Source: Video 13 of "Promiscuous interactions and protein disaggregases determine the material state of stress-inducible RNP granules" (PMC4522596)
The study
The authors use live fluorescence microscopy of budding yeast and human cells to examine the material properties of P bodies and stress granules, and to test how protein disaggregases affect them.

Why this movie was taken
It varies the amount of Hsp104, a yeast disaggregase, during heat stress. The endogenous hsp104 gene is deleted and replaced by plasmid-borne Hsp104 under a GPD (high, top row), ADH1 (medium, middle row) or SUP35 (low, bottom row) promoter. Left column, green: the P-body protein Edc3, GFP-tagged at its own locus. Middle column, red: mCherry-tagged mutant luciferase, a misfolding-prone protein expressed from a plasmid. Right column: merge. Cells are shifted to 46°C and later returned to 25°C; time and temperature are printed at top left. The clock reads 5 min in the first frame and 307 min in the last (61 frames, so about 5 min apart on average). Scale bar at bottom right; its length is not stated for this video.

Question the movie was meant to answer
How, if at all, does the level of Hsp104 affect the distribution of Edc3 and luciferase, and their relation to each other, during heat shock and afterwards?

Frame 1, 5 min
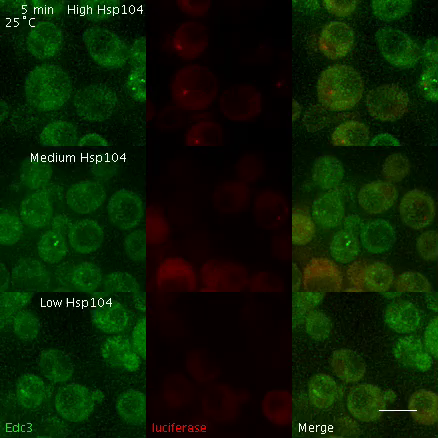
Each budding yeast cell here carries two proteins that can leave the soluble cytoplasm. Edc3 is a scaffold that, in other work, helps mRNA-decay factors and untranslated mRNA gather into P bodies. The mutant luciferase folds poorly and reports how well chaperones cope. Hsp104 is a hexameric AAA+ ATPase that, with Hsp70 and Hsp40, threads polypeptides out of aggregates so they can refold. Heat at 46°C should unfold luciferase and many native proteins while translation falls, so varying Hsp104 tests whether disaggregase supply determines where the two proteins go, whether they mix, and whether they separate again at 25°C.

Now, at 25°C, the cells are largely unstressed. Edc3 is mostly dispersed through the cytoplasm at all three levels, with small puncta in only a few cells, probably basal P bodies. Luciferase is also mainly diffuse, and its abundance differs between neighbours, as expected from plasmid expression. Several high-Hsp104 cells already hold one compact luciferase focus, as does a medium cell; none is clear in the low row. These foci show no obvious Edc3 enrichment, so they are probably small misfolded deposits separate from P bodies. With so few cells and dim luciferase in many, this does not yet show an effect of Hsp104 dose.

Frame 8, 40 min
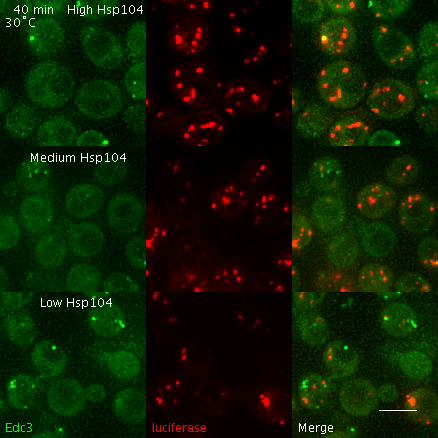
The misfolding-prone luciferase collapses out of solution with mild warming alone: the clock reads 30°C, so the 46°C shock has not yet come. Luciferase is still largely diffuse at 10 min, but many small foci dot the cells at all three Hsp104 levels by 15 min. They then brighten, and some cells gain larger clumps or a chain as the diffuse signal fades. This suggests that destabilised luciferase exposes sticky segments, nucleates at many sites, then grows by recruitment and coalescence; in other work, yeast chaperones gather such misfolded protein into similar deposits. Even high Hsp104 does not prevent this, and plasmid-driven luciferase abundance confounds comparing amounts between rows.

Edc3 responds differently. It stays mostly dispersed, with puncta that come and go in a minority of cells, probably small P bodies. Most are distinct from luciferase foci, though one high-Hsp104 cell shows overlap. Aggregated luciferase therefore does not generally draw in Edc3 at this temperature.

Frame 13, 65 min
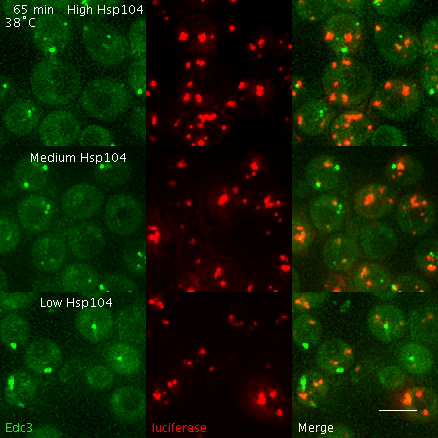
The step to 38°C, reached at 50 min, pushes Edc3 to condense more widely. By 55 to 60 min, brighter puncta appear in more cells at all three Hsp104 levels, including medium cells that had none, while much Edc3 stays diffuse. These are probably P bodies growing as heat slows translation initiation and frees mRNA for the decay machinery. They shift and change between time points, so they look mobile rather than fixed. Puncta stand out most in low-Hsp104 cells, but some were there already, so dose need not be the cause.

Luciferase consolidates: scattered foci give way in several cells to fewer, larger clumps, probably by collision and chaperone-assisted gathering. High Hsp104 does not clear them, perhaps because unfolding outpaces extraction.

The two proteins often sit side by side but mostly remain distinct. The high-Hsp104 cell with overlap at 40 min now has its bright Edc3 focus apart from luciferase, so that contact was probably transient or a chance superposition.

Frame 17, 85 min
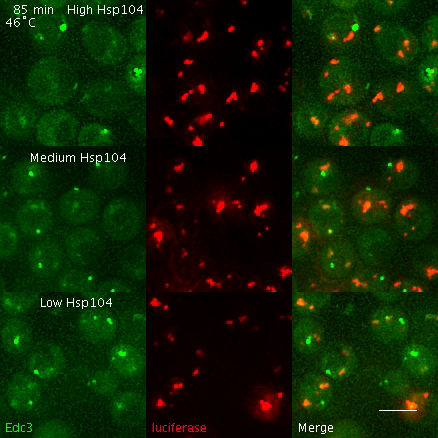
Edc3 is only just starting to collect at the luciferase deposits as the heat becomes severe. The temperature stays at 38°C through 80 min and reads 46°C only at 85 min. At that point Edc3 is enriched at more deposits, most clearly in low-Hsp104 cells, including one whose Edc3 was nearly even around its luciferase at 75 to 80 min. In high and medium cells the change is still slight, and the overlap in one medium cell was already present from 60 min, before 46°C. Other deposits with equally bright luciferase have no matching Edc3, so bleed-through is unlikely. Probably some Edc3, or its RNA-protein partners, now misfolds or sticks to exposed aggregate surfaces.

The bright Edc3 puncta mostly remain separate, and are probably still P bodies. In one medium cell a punctum overlaps luciferase at 70 to 75 min, then lies beside it, so contact alone does not fuse the two.

Luciferase keeps consolidating, with small satellites lost and clumps compacting. High Hsp104 prevents neither this nor the earliest overlap, and with so few deposits a dose effect cannot yet be claimed.

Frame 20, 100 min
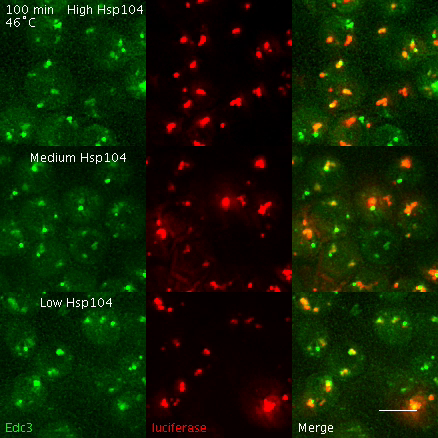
Within 5 to 10 min at 46°C, Edc3 leaves the cytoplasm for many assemblies, and much of it gathers at the luciferase deposits. Clear Edc3 enrichment spreads from roughly a third of deposits in high and medium cells at 85 min to about three quarters by 90 to 95 min, and to nearly all in low cells. One high-Hsp104 cell with nearly even Edc3 at 85 min gains an Edc3-rich luciferase focus by 90 min and more by 95 to 100 min.

The luciferase deposits themselves change little, so Edc3 is mainly joining existing aggregates. Heat-released mRNA probably promotes Edc3 condensation, while misfolded protein offers sticky surfaces where these assemblies form or dock. But a medium cell with no detectable luciferase deposit also forms Edc3 patches, so visible luciferase aggregates are not required. Elsewhere Edc3 puncta remain separate or merely touch luciferase, so mixing is incomplete.

High Hsp104 does not block this association. Edc3 is most concentrated on deposits in low-Hsp104 cells, a possible early dose effect, though those cells also hold less luciferase.

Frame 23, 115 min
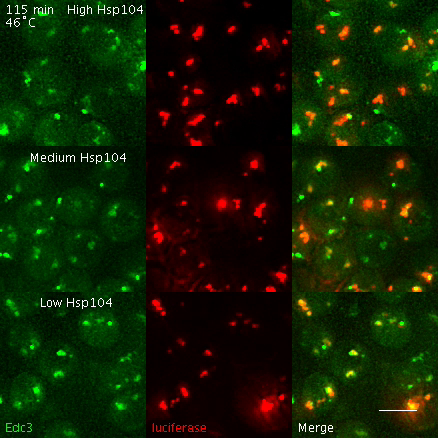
A clearer Hsp104 dose effect appears while the cells are still at 46°C: in high-Hsp104 cells, Edc3 begins to part from luciferase. Several of their deposits lose Edc3 while luciferase stays bright, some gradually from 100 min and others mainly between 110 and 115 min. Distinct, brighter Edc3 clusters lie beside or away from these deposits, as if P-body material were regrouping separately. In medium and low cells most Edc3-rich deposits persist or gain slightly.

Abundant Hsp104 is probably extracting Edc3 or its partners faster than they re-associate, while luciferase, more stably misfolded, remains aggregated. Edc3 still overlaps some high-Hsp104 deposits, and the sharpest losses rest on one time point, so P bodies moving out of focus could contribute.

Luciferase deposits are nearly static at all three levels, so even high Hsp104 is not visibly dissolving them.

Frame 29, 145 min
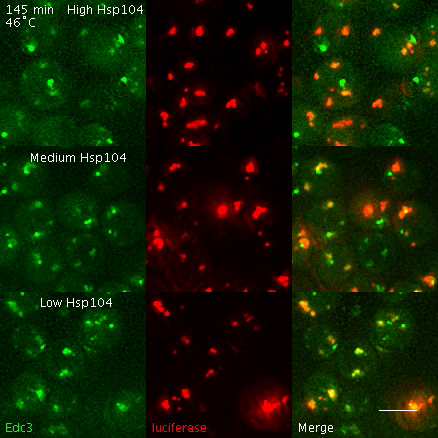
At 46°C, the Hsp104 dose effect now holds over time. In high-Hsp104 cells, Edc3 increasingly sits in one or a few bright, mobile bodies beside or away from luciferase, and most deposits retain only weak Edc3. One body shifts from the end of an elongated deposit to one flank and then the other between 115 and 125 min without merging. The bead-like rows at 135 min are probably single bodies moving during a z-stack, not real chains.

Low-Hsp104 cells keep Edc3 locked onto luciferase, and these mixed deposits barely move. Medium cells are intermediate: mixed deposits persist while free, mobile Edc3 bodies appear in some of the same cells.

This strengthens the 115 min reading, since the separation no longer rests on one time point. Abundant Hsp104 probably keeps P-body components from being trapped by misfolded protein, leaving them free to form dynamic P bodies. Luciferase stays aggregated at all doses; one high-Hsp104 deposit fades only at 145 min, possibly by leaving focus.

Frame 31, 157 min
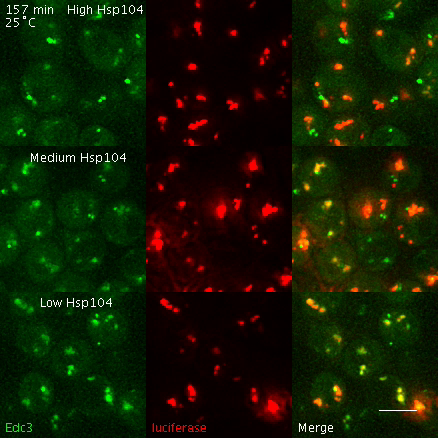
Cooling to 25°C, in place by 152 min, relieves the unfolding stress, but neither protein returns to solution within these first minutes. Luciferase deposits persist at all three Hsp104 levels with little change in size, so stopping the heat is not enough. They probably have to be taken apart by Hsp104 with Hsp70 and Hsp40, which is slower work.

The dose difference set up at 46°C carries over. In high-Hsp104 cells, free Edc3 bodies still roam: one travels from the cell centre to the periphery, then lies against a luciferase deposit without obvious mixing. Medium cells keep several mixed deposits alongside mobile Edc3 bodies, some now looking smaller, though movement and focus could explain that. In one medium cell, a bright Edc3 spot on a large luciferase deposit weakens, perhaps early release. Low-Hsp104 cells hold Edc3 on luciferase almost unchanged, suggesting trapping in stable aggregates rather than an association maintained only by heat.

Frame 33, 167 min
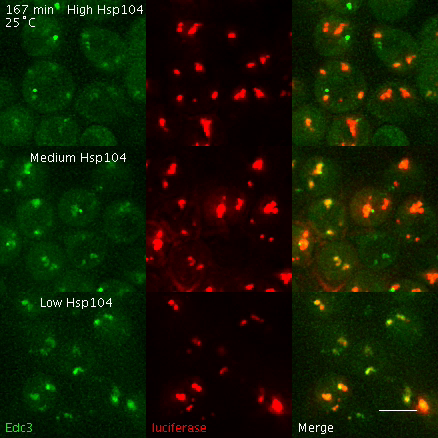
High-Hsp104 cells are beginning to dissolve their free Edc3 bodies, which probably reflects P-body disassembly as cooling lets translation restart and draw mRNA away. In the large central cell, the mobile Edc3 material seen at 157 and 162 min is reduced to one small round spot by 167 min. Two cells below it lose their distinct bodies, and a neighbour's weakens and then disappears, while diffuse Edc3 looks somewhat stronger. Other high cells still hold a bright body, so the loss is partial, and focus may contribute.

Luciferase does not follow: its deposits stay bright and compact, some only shifting or turning, as one elongated deposit does. Edc3 kept free of misfolded protein can therefore disperse before the aggregates are resolved.

Medium cells lose some free puncta but keep their mixed deposits, and low cells still hold Edc3 on luciferase. Modest dimming or rearrangement in a few low cells is not convincing release. Trapping probably blocks this quick route back to solution.

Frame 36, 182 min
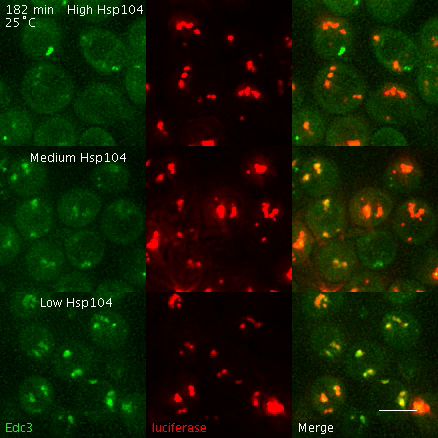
High-Hsp104 cells continue to return Edc3 to solution well before luciferase clears. The large central cell loses its last Edc3 spot by 172 min and stays nearly even through 182 min, so the loss seen earlier now persists. Recovery is not synchronous: a neighbour keeps a bright body that moves away from luciferase, and others show small, transient puncta, probably P bodies that still remodel.

Luciferase deposits in these cells move and regroup. In the central cell, scattered deposits gather into a row of three by 182 min; in the cell beside it, two come into contact. The pieces remain distinguishable, suggesting solid aggregates that cluster rather than fuse like liquid, perhaps carried on organelles or by cytoplasmic motion.

Medium cells lose some free puncta, and Edc3 on their mixed deposits now starts to dim, by roughly 10 to 30 percent since 167 min, while luciferase there does not, so slow release is probably under way. Low-Hsp104 cells still retain most Edc3 on luciferase; a mixed deposit that was faint at 167 min is bright again from 172 min, so its dimming was probably defocus, not release.

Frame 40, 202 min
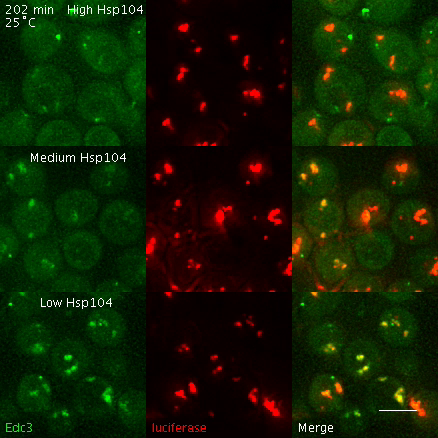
Medium cells release Edc3 at very different rates, which does not fit trapping by luciferase alone. A cell with no visible luciferase deposit loses the rest of its Edc3 patch between 182 and 197 min and is nearly even by 202 min. But over the same period the right-hand medium cell loses nearly all the Edc3 on its large, unchanged luciferase deposit, while two left-hand neighbours still hold theirs. Plasmid-borne Hsp104 probably differs between cells, and how tightly Edc3 is bound may differ too.

High-Hsp104 cells keep most Edc3 dispersed. One retains a small bright body that moves around the cell, and in another a spot meets luciferase at 192 min but is gone at 197 min, so contact now need not lead to capture.

Luciferase still persists, with pieces drawing together in the large high-Hsp104 cell and a medium cell. High-Hsp104 deposits may be starting to shrink by 197 to 202 min, though clustering could account for that. Low-Hsp104 cells retain Edc3 on luciferase. In one, two mixed deposits approach and then separate with Edc3 still attached, so these deposits can move without releasing it.

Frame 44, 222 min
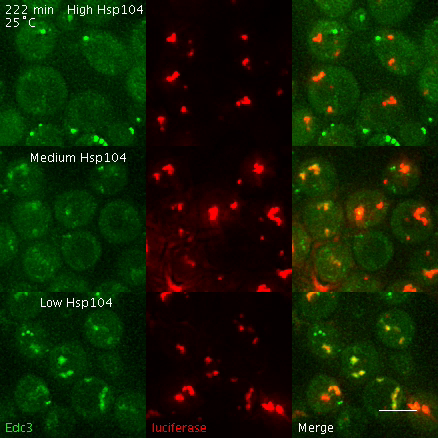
High-Hsp104 cells are now dissolving luciferase as well as freeing Edc3. In the three largest deposit-bearing cells, luciferase held in compact aggregates has fallen by about a third since 172 to 187 min, while edges stay sharp and medium and low deposits hold nearly steady, so neither defocus nor bleaching explains it. In other work, yeast lysates reactivate aggregated luciferase only when Hsp104 is present [PMC5440654]. Abundant Hsp104 is probably extracting this luciferase slowly, well after Edc3.

The same row rebuilds separate Edc3 bodies, probably P bodies. From 207 to 222 min, bright puncta appear in several cells, including the elongated upper cell, and stay apart from luciferase. Translation or nutrient state could drive this. The row of beads in one cell may again be a body moving during the z-stack.

Edc3 keeps leaving mixed deposits at lower doses. In one medium cell its patch fades while luciferase is still compact, and a low cell has lost nearly half its overlapping Edc3 since heat while luciferase stays bright. Its central neighbour retains strong overlap. Limited Hsp104 therefore probably slows release rather than preventing it.

In the central medium cell, a smaller luciferase piece separates from the large deposit, approaches again, then moves away, supporting reversible clustering over fusion.

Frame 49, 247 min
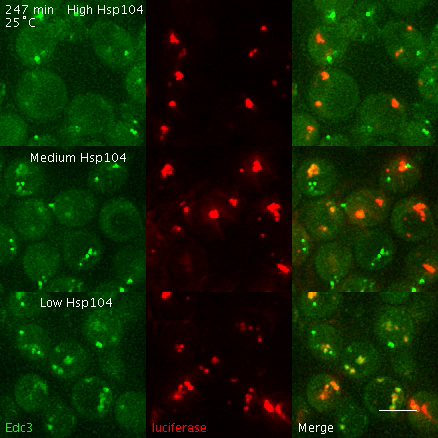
High-Hsp104 cells go on clearing luciferase: by 247 min their main deposits hold about 40 to 60 percent of what they held at 172 to 187 min, becoming smaller and often rounder, while low-Hsp104 deposits are unchanged. Diffuse luciferase does not visibly rise, so the extracted protein may be degraded or spread too thinly to see. In the lower-left medium cell, luciferase blurs into haze from 227 min as its Edc3 disappears; new Edc3 puncta there stay sharp, but its deposit could have left focus. Other medium deposits mostly persist, and the upper-left pieces join by 242 min.

Yeast at all three levels also hold newly assembled free Edc3 bodies, probably P bodies. The medium cell without a visible luciferase deposit was nearly even at 222 min, yet it forms puncta by 232 min and a cluster by 247 min. Release from luciferase aggregates is therefore not required. Yeast leaving exponential growth accumulate P bodies [PMC8910029]; nutrient depletion or imaging stress could act here, but this is untested.

Medium and low cells can hold both Edc3 states at once. The upper-left medium cell builds distinct puncta beside its mixed deposit from 237 min, and a low cell gains a bright free spot by 247 min. New P bodies thus mostly escape capture at 25°C, while Edc3 trapped during heat leaves slowly.

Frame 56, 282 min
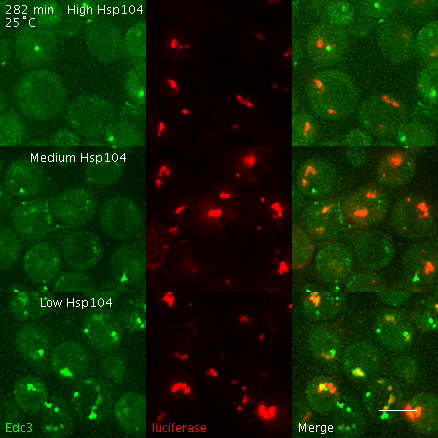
Yeast with medium Hsp104 dissolve much of their second wave of Edc3 bodies, and high-Hsp104 cells some of theirs, so these P-body-like assemblies remain reversible. In the medium cell without a visible luciferase deposit, the cluster becomes one bright spot by 252 to 257 min, disperses by 267 min and stays mostly gone. In the upper-right medium cell, an Edc3 spot repeatedly meets and leaves luciferase before vanishing, again showing contact without capture. The upper-left medium deposit keeps most luciferase but holds only about half the Edc3 it had at 212 to 227 min, consistent with slow extraction.

Low-Hsp104 cells retain bright free puncta and several mixed deposits. In the central cell, scattered mixed pieces lie together by 282 min with Edc3 still attached, so gathering does not itself sort the proteins.

Luciferase clearance continues unevenly at high Hsp104. Two large cells keep losing it and the elongated cell dims from two deposits to one faint spot, but the central cell levels off. A compact deposit opens into a thinner row from 272 min, as expected of loosely joined pieces being eroded. The right-hand medium deposit also begins to shrink, while low deposits do not, so luciferase clearance probably scales with Hsp104 dose too.

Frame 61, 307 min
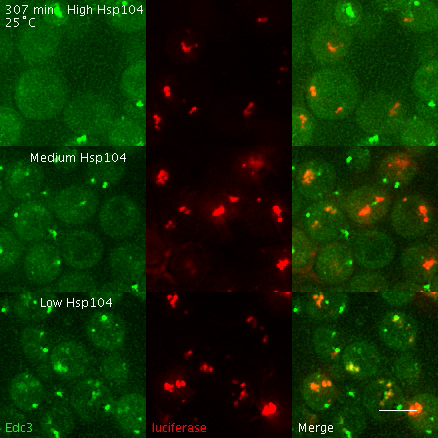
By the end of recovery, Hsp104 dose has affected both proteins: it speeds Edc3's escape early and luciferase clearance later. High-Hsp104 cells hold most Edc3 in solution; the upper-left cell loses its spot beside luciferase, while a few neighbours keep bright separate bodies. Their luciferase is reduced but not gone about 155 min after cooling: compact deposits in three cells have lost roughly 40 to 70 percent since 172 to 187 min, though one at the edge of the field is unchanged. Re-aggregation of this mutant could slow clearance.

Medium cells lie between. Some luciferase deposits have shrunk by about a third and others not at all; the upper-right one looks blurred, so defocus is possible there. Some cells hold free Edc3 puncta, but the one without visible luciferase stays nearly even, so reassembly is not shared by all. In the central cell, Edc3 touches the large deposit at 292 to 297 min and has left it by 302 min, another contact without capture.

Low-Hsp104 luciferase is nearly unchanged and Edc3 release is slow and uneven. In the lower-left cell, an Edc3 spot over luciferase at 282 min is gone by 287 min, probably a passing P body; the steadier signal is about half its level during heat. Its central neighbour remains strongly mixed.

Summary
In yeast, heat drives a misfolding-prone luciferase and the P-body scaffold Edc3 out of solution by separate routes that can become entangled. Luciferase forms many foci by 15 min at 30°C, then consolidates into fewer clumps. Edc3 condenses more widely at 38°C (50 to 80 min), mostly apart from luciferase. Within 5 to 10 min of reaching 46°C (85 min), much Edc3 joins the luciferase deposits at all Hsp104 levels, most strongly in low cells, probably because heat-released mRNA and exposed sticky surfaces favour co-assembly. From about 115 min, still at 46°C, high-Hsp104 cells separate the two, while low-Hsp104 cells keep them mixed. After cooling (25°C by 152 min), high-Hsp104 cells disperse much of their Edc3 by 167 to 182 min. Medium deposits shed Edc3 gradually, some almost completely by 202 min, and low cells retain mixed deposits to 307 min. From about 207 min, free Edc3 bodies form again. Luciferase clears later and more slowly: in three high-Hsp104 cells compact deposits lose roughly 40 to 70 percent between about 180 and 300 min, medium deposits lose from nothing to about a third, and low deposits hardly change.

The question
Higher Hsp104 does not prevent either protein from assembling, or their first mixing (90 to 100 min). It is associated with earlier separation of Edc3 from luciferase during heat (115 to 145 min), faster return of Edc3 to solution at 25°C, and later, partial clearance of luciferase. At 157 and 222 min, Edc3 is mostly apart from luciferase in high cells, partly mixed in medium cells and strongly mixed in low cells; some low-Hsp104 mixing remains at 307 min. Edges stay sharp in the shrinking high-Hsp104 deposits, and low-Hsp104 deposits do not fade, so defocus or bleaching is unlikely to explain the luciferase loss. Few cells, plasmid variability and saturated display limit the numbers. The movie cannot show that Hsp104 acts directly on Edc3, nor that luciferase is what holds Edc3: in a companion movie without luciferase, cells lacking Hsp104 also keep Edc3 foci long after cooling, whereas wild-type cells lose most.

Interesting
1. Free Edc3 bodies touch luciferase at 25°C without being captured (192 to 197 and 292 to 302 min), although Edc3 joined deposits at 46°C. Deposits may be adhesive only while proteins are unfolding, or Edc3 itself may be heat-altered. Moderately sure. Test: induce P bodies by glucose withdrawal beside preformed aggregates at 25°C and 46°C.

2. Edc3 bodies return from about 207 min, then dissolve and sometimes reform, even in a cell without visible luciferase. Wild-type cells in the companion movie show a similar rise about 80 min after cooling, so neither luciferase nor altered Hsp104 is needed. Nutrient depletion, imaging stress or fluctuating translation could drive this. Sure of the return, unsure of the cause. Test: perfuse fresh medium, reduce light, image unheated controls and report translation.

3. Luciferase pieces gather and separate while remaining distinct, for example in the central medium cell around 222 min. This suggests loosely tethered solids rather than fusing liquid. Moderately sure, given possible rotation and overlap. Test: photobleach single pieces, and track them in 3D with organelle markers and actin inhibition.

